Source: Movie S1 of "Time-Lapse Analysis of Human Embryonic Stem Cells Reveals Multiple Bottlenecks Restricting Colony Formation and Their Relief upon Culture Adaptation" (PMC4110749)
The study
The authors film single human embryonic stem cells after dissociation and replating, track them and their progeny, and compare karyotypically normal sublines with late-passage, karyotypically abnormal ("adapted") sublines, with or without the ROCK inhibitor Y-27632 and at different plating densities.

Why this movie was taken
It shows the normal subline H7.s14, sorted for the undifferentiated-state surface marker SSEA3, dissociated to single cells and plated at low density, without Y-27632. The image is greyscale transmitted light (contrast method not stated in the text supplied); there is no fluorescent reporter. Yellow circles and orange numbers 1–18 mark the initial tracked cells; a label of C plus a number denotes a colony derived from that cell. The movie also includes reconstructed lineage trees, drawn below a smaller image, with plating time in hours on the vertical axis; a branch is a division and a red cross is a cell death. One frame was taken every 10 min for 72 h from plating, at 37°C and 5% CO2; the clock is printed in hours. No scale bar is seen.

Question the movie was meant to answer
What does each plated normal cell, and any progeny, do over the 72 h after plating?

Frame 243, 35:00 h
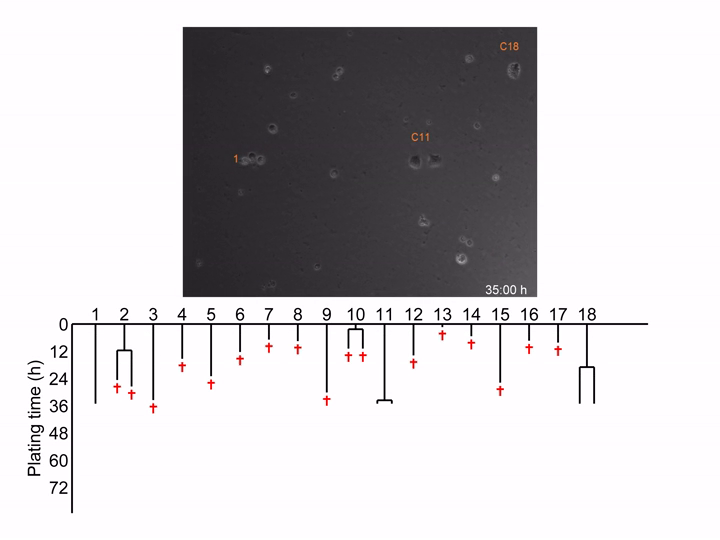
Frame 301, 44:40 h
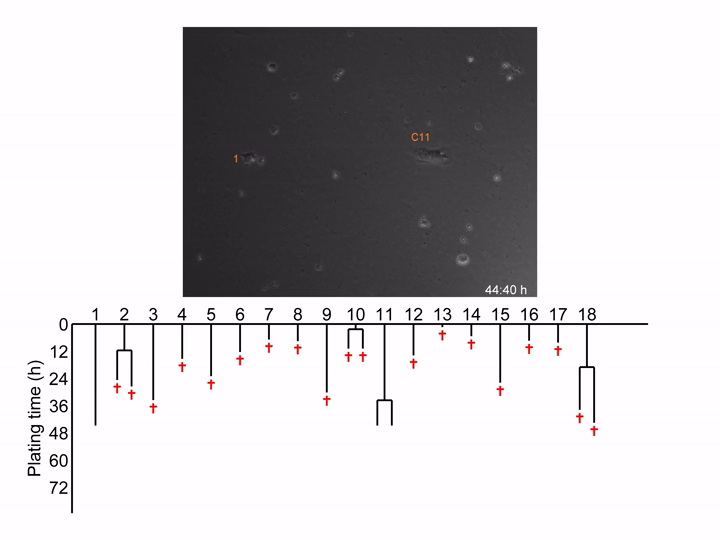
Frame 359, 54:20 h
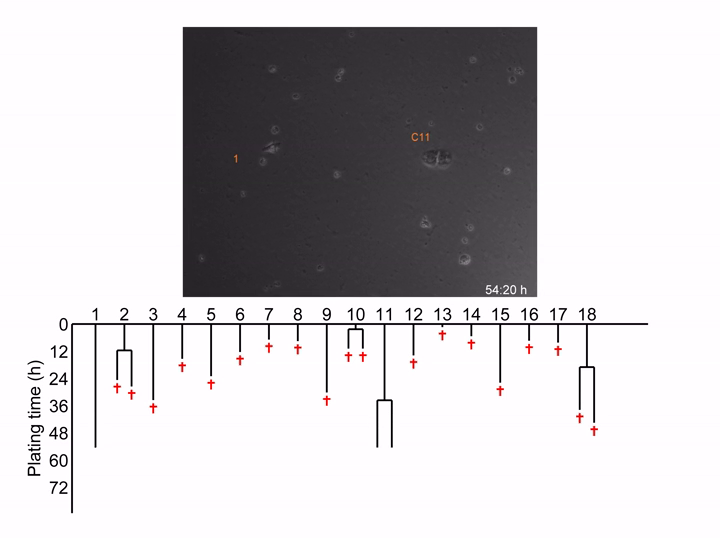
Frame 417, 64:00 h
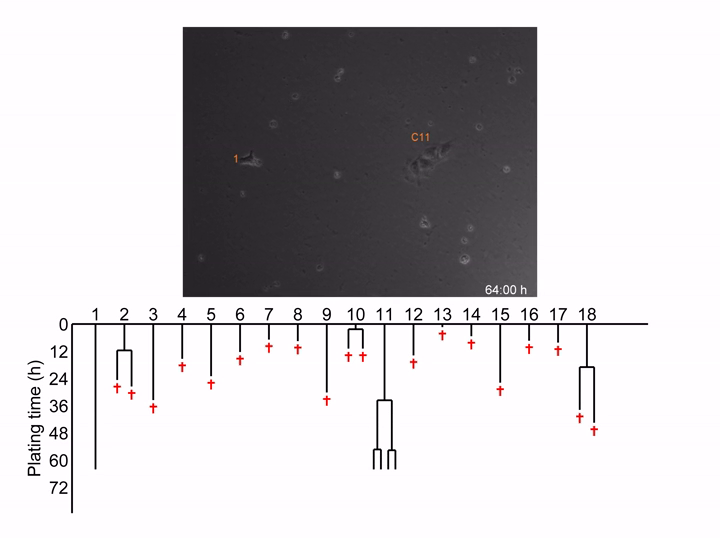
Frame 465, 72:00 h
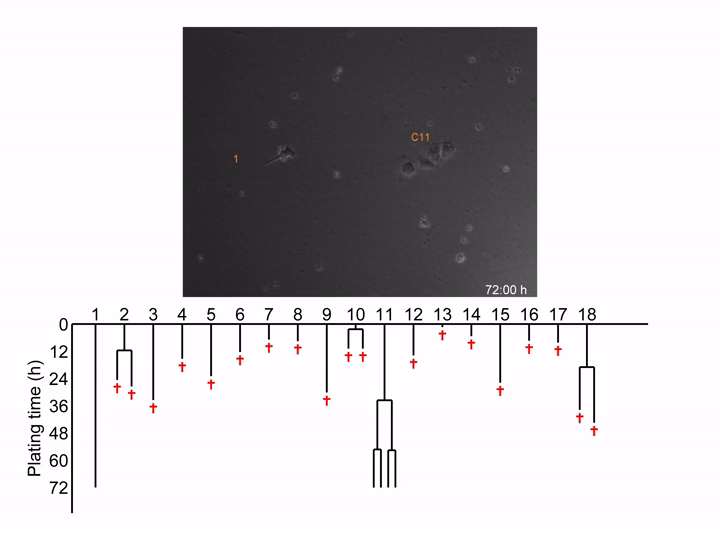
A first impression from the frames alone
A surviving pluripotent-culture cell collects the two dead daughters of its plating neighbour, one after the other. Seen: at about 52:00 h cell 1 draws over the nearer remnant, and a bright spot then travels with it. The second remnant stays in place (54:10 to 58:40 h) until cell 1 returns. By 60:50 h no free remnant is left there, and cell 1 carries bright lumps to 72 h. Known: healthy neighbours can clear apoptotic cells in early mouse embryos. Inference: this could be non-professional efferocytosis by a lone human ES cell, possibly gaining nutrients or changing its state. Surface sticking and dragging is not excluded. The repeat makes a single chance collision less likely.

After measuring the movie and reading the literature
A stem cell drags along two dead neighbours
In one film, a single late-settling human embryonic stem cell picked up and carried the remains of both daughters of the cell plated beside it, but the film cannot show whether it swallowed them, and what can be seen looks more like remains stuck to its outside.

Uptake could not be tested on this film: no label, no z-stack, and the one substitute test failed, because live cells scored the same as the cell carrying remains. What is seen is carriage: 2 of 2 remnants of one neighbour's daughters, carried by 1 cell, with a swallowing cup or closing rim in 0 of 2.

Most normal human embryonic stem cells plated singly die, and their rounded remains can stay on the dish for days. Cell 1 was plated touching cell 2. Cell 2 divided at 11-12 h and both daughters died at about 25 and 27.5 h. Cell 1 stayed a round, granular body until 38-41 h and only then spread and moved. The nearer remnant was not first met at 52 h: it had touched cell 1 since 27.5 h and lay against it as it spread. From 52 h it travelled with the cell. The second stayed fixed through several visits, was covered at 59-60 h, and remained in place under or beside the cell until about 66:30. By 67:10 its site was empty (local SD 0.8, blank 1.0) and cell 1 had moved off. Background shift was at most 1.3 px, and an uncollected remnant persisted to 72 h.

In the sharpest frames the first rides as a rimmed bump on the flank, and at the end two lumps project from opposite sides of a thin cell. Of 5 contacts traced in this movie, 3 ended in carriage and 2 did not: cell 9 pressed against two remnants for hours and left both. In the clump movie, large spindly cells, possibly carried-over fibroblasts (inference), tow bodies outside their outline and one is left behind. Surface sticking and towing is the simplest reading. Against it, neither remnant was lost in 12-20 h.

The best hint of uptake is 1 colony in the adapted-cell movie: bodies stuck to C3 leave its outline by about 55 h and bright inclusions later move within it. Similar spots occur in other colonies, so this is weak.

The text, the figures opened (1, 2, 4) and the supplement passages read do not mention these contacts. The end-point stain shows a compact signal at cell 1 that cannot place the remains. Uptake of dead cells by embryo cells, tissue cells and, at low rate, human iPS cells is known, so even if confirmed this is a new case of a known behaviour.

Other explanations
1. Non-professional efferocytosis, complete or in progress, about 20%. For: retention to 72 h; bright lumps apparently over the cell body (frames 396-440); in S2 bodies outside C3 are lost from its outline by about 55 h and small bright inclusions move within C3 at 62-72 h (1 colony). Against: cup or closing rim in 0 of 2 events; lumps still project; no digestion measured; similar bright spots in C4 and C6 of S2, where no uptake was traced; in S2 cell 1, fragments of cell 2 touched the cell and mostly vanished, possibly floating away.
2. Mistaken identity (the mover is a daughter of cell 2 and one remnant is cell 1), about 7%. For: three round bodies touch at frames 198-254 and cell 1 looked unhealthy for about 40 h. Against: the left granular body can be followed in the sampled frames to spreading, and the authors' tree agrees. It would not change the towing.
3. Chance overlap or independent floating, about 2%. Against: the second site empties as cell 1 leaves, and the carried spot follows the cell.
4. Drift, focus or display artefact, below 1%: patch shift at most 1.3 px and cell 5's remnant persists.

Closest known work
Nearest: PMC9537123 (opened, keyword passages): SSEA3-positive Muse cells, mesenchymal and neural stem cells phagocytose apoptotic differentiated cells and change state; human iPS cells show low activity (4.9% at 5 h, 5.3% at 20 h). Same: stem cells taking up dead cells, including a pluripotent line. Differs: added foreign fragments and labelled uptake; here unlabelled same-culture corpses.
PMC8085119 (opened, passages): mouse blastomeres engulf more than 20% of apoptotic neighbours; its introduction cites epiblast cells engulfing apoptotic bodies in time-lapse. Differs: embryo, uptake shown by membrane stain and EM.
PMC6695441 (opened, passages): all 21 normal tissue cell lines tested engulf dead cells of their own kind. Differs: no human ES cells among the passages read.
PMC11390485 (abstract only): hair-follicle stem cells clear dead neighbours. PMC5428844 (abstract only): single and paired hESC motility; corpses not mentioned in the abstract.
Left as new: only that one isolated hESC carried 2 corpses for 12-20 h; uptake itself would be the known kind and is not shown.

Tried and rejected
Rotated-template test for an intact corpse ring after pickup: not discriminating (cell 1 0.57-0.75, live cell 11 and colony 0.54-0.69); the intended blank box contained another round body and scored 0.82-0.86, so it failed as a negative. Bright-spot counts in S2 were contaminated by labels and colony edges, so not used. Scale conversion: the Fig 1 bar and the stated plating density do not agree when applied to the movie field, so distances stay in pixels. The first crop for S2 cells 1 and 2 missed the cells and was redone; there, cell 2's fragments touch cell 1 but mostly vanish and could have floated off, so it does not count as uptake.

